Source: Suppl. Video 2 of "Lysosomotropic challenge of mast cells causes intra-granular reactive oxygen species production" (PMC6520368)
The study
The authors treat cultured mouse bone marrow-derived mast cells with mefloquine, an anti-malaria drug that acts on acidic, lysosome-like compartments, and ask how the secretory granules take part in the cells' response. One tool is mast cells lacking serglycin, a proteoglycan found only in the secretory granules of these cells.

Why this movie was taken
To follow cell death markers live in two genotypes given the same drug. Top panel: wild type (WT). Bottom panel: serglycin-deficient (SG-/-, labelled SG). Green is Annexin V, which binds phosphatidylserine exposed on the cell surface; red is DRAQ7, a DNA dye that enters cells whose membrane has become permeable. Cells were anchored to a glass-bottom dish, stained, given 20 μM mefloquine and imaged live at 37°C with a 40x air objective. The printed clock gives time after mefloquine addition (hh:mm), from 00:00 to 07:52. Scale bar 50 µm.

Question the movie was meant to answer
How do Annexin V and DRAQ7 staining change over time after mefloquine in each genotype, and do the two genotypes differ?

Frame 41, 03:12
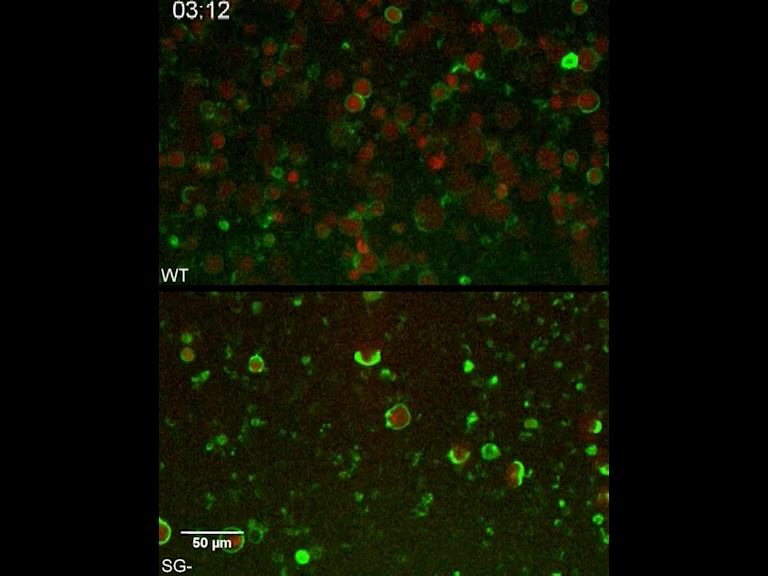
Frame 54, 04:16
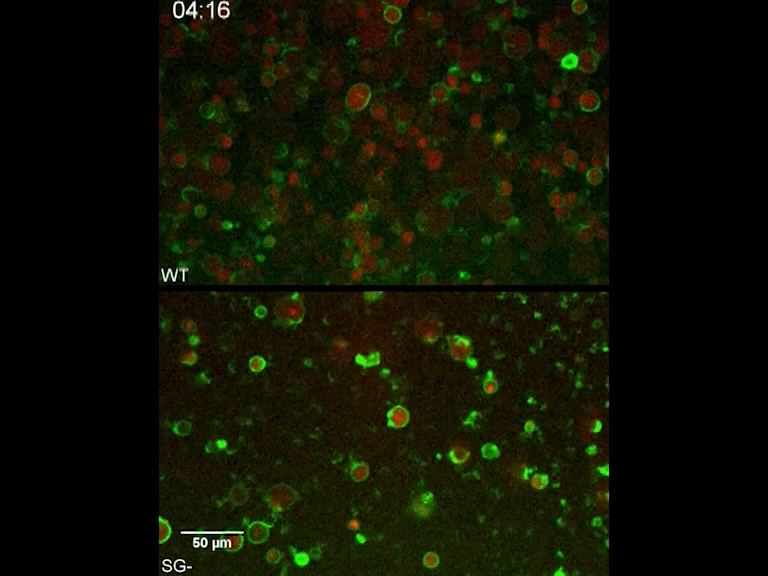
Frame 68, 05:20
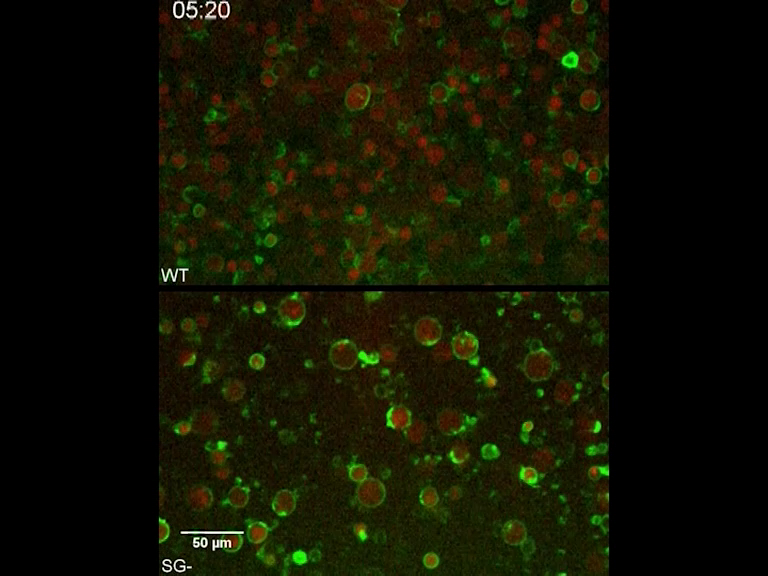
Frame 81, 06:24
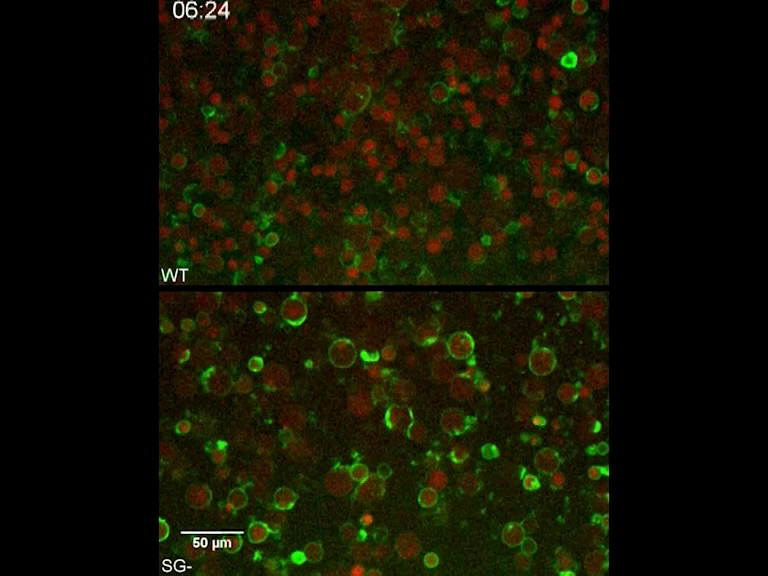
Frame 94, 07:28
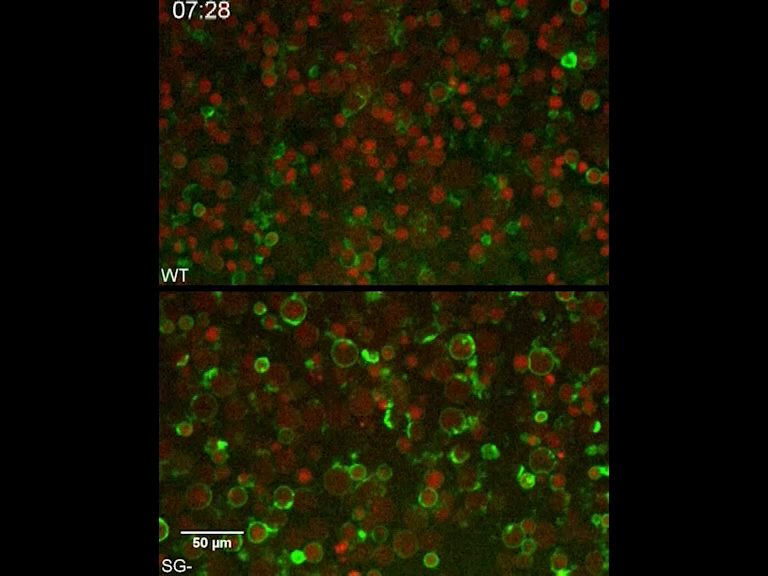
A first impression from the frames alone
Permeabilisation and mechanical rupture can be separated by hours. This cell takes up DRAQ7 at about 02:56 and then holds a closed, thickening rim around a compact nucleus for over two hours. After about 05:20 the nucleus broadens and dims, the rim splits into two opposing crescents, and the DRAQ7-filled body is gone by about 07:04, leaving stiff-looking strips. Other mutant cells open within 8 to 16 minutes of leaking. The wide range suggests a second step after leakage. Inference: it could be chromatin swelling, cortex breakdown or an active rupture step; in other lytic deaths NINJ1 drives plasma-membrane rupture after smaller leaks.

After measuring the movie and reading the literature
Dead mast cell splits open hours after leaking
One mefloquine-treated mast cell let a DNA dye in, stayed closed as a shrunken dead body for about two hours, and then, within one 8-minute interval, its nucleus spread and its outer rim broke open, while most of the other dye-filled cells followed did not clearly open.

The tests that would settle the mechanism cannot be run on this movie: it has no large-protein marker, no glycine, NINJ1 or DNase condition, and 8-minute sampling. What remains is a clear event in one cell, with a few weaker companions.

In that serglycin-deficient cell an Annexin V outline appears at 02:40-02:48 and DRAQ7 enters at 02:56. The cell then shrinks and its nucleus becomes a bright compact ball, almost unchanged from 03:36 to 05:04. By 05:12 the outline has gaps at the top and lower left and the red ball has spread. Total red stays nearly constant for 16-24 minutes while its half-maximum radius grows from 7 to 10 pixels: the same dye over a larger area. Leak to opening took 128-136 minutes. Drift is negligible and eleven other red cells hold nearly steady over that step.

Among 15 mutant cells whose leak is seen, two open within about 16 minutes, two open late (this one, and cell I gradually after about 76-84 minutes), two are ambiguous, and nine still look closed after more than three hours. One wild-type pair also opens late, so lateness is not special to the mutant. I withdraw a second wild-type example because its ring was never seen closed.

Several results speak against a stronger reading. An automatic closure score failed to register the target's opening until after 05:52, so that opening rests on a fixed-centre profile and the images, and 'closed' in the others is judged by eye. Closed-looking cells also lose red late, so red loss alone does not show release. In cell I the red spreads about 40 minutes or more before the rim opens, and other broad nuclei never break their rims, so chromatin swelling is at most one possible driver, timed with opening in 1 of 15. Decay of the cortex and lamina, a pull from a neighbour that arrived one interval earlier, or NINJ1 remain open. The gaps do not face the neighbour, and published NINJ1 activation follows swelling, whereas this cell shrank.

The source paper prints what appears to be this cell in Fig. 2a, crescents included, but in the passages read neither text nor legend describes or times the opening. Separation of dye entry from lysis is known in pyroptosis and secondary necrosis, and chromatin-driven rupture in neutrophils. This is a new, unremarked case of a known kind: an already leaky corpse that fails one to two hours later, in few cells.

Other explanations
1. Passive decay of cortex and nuclear lamina in a corpse, releasing both rim and nucleus. For: variable delays, gradual fraying in I. Against: sudden onset in the target. About 35%.
2. Chromatin swelling as driver. For: same-interval spreading in the target. Against: I spreads about 40 min or more before opening; nuclei of C, D and G broadly fill their rims and stay closed. About 30%.
3. Pulling by a neighbour. For: a red body appears at the lower right at 05:04, one interval before opening, and the right strip later follows its edge. Against: the gaps are at the top and lower left; H touches I for hours and G is touched late, both staying closed. Contact is not sufficient, but may trigger. About 20%.
4. NINJ1-type active rupture. For: NINJ1 loss cuts LDH release but not dye entry in secondary necrosis. Against: untested here; the target shrinks before opening, while swelling is the published trigger. About 10-15%.
5. Focus change or rolling. Against: drift 0.3 px or less, neighbours steady, total red kept, strips sharp. Below 5% for the opening. For the later loss of red, leaving the plane, bleaching or the rising background are as likely as release.

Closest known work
NEAREST: PMC5682879 (opened): in pyroptotic macrophages small-dye entry and lysis are separable, normally by several minutes, longer with glycine. Same principle; left as new here are only the cell and drug, and a natural delay of one to two hours in 2 of 15 mutant cells.
PMC10657445 (opened): in secondary necrosis NINJ1 loss lowers LDH release but not Sytox entry; same two-step logic with molecular evidence.
PMC9754625 (opened): glycine blocks NINJ1 clustering and rupture, including post-apoptotic lysis.
PMC6138659 (opened): chromatin swelling ruptures neutrophils in NETosis; there chromatin swells in a still-closed cell, here the cell was already leaky and condensed.
PMC10611922 (opened): pyroptotic corpses keep organelles over 3 h despite protein release, like the 9 of 15 that look closed.
PMC13103083 (opened): trifluoperazine on mast cells; in the passages read, flow categories and no rupture timing.
PMC6294780 and PMC8140557: search results only, not opened.

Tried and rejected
Field-wide focus jump and drift and bleaching as cause of the opening step: rejected. Mutant-only behaviour: rejected on one wild-type pair. Rapid opening as the rule: rejected, 2 of 15. Contact as a sufficient cause: rejected. Wild-type cell b as a late opener: withdrawn. Automatic closure score: failed on the target and A, so not used to prove closure. Chromatin swelling as a general driver: weakened by I, C, D and G. Large-protein, glycine, NINJ1 and DNase tests: impossible with these data. No full interval distribution was measured.

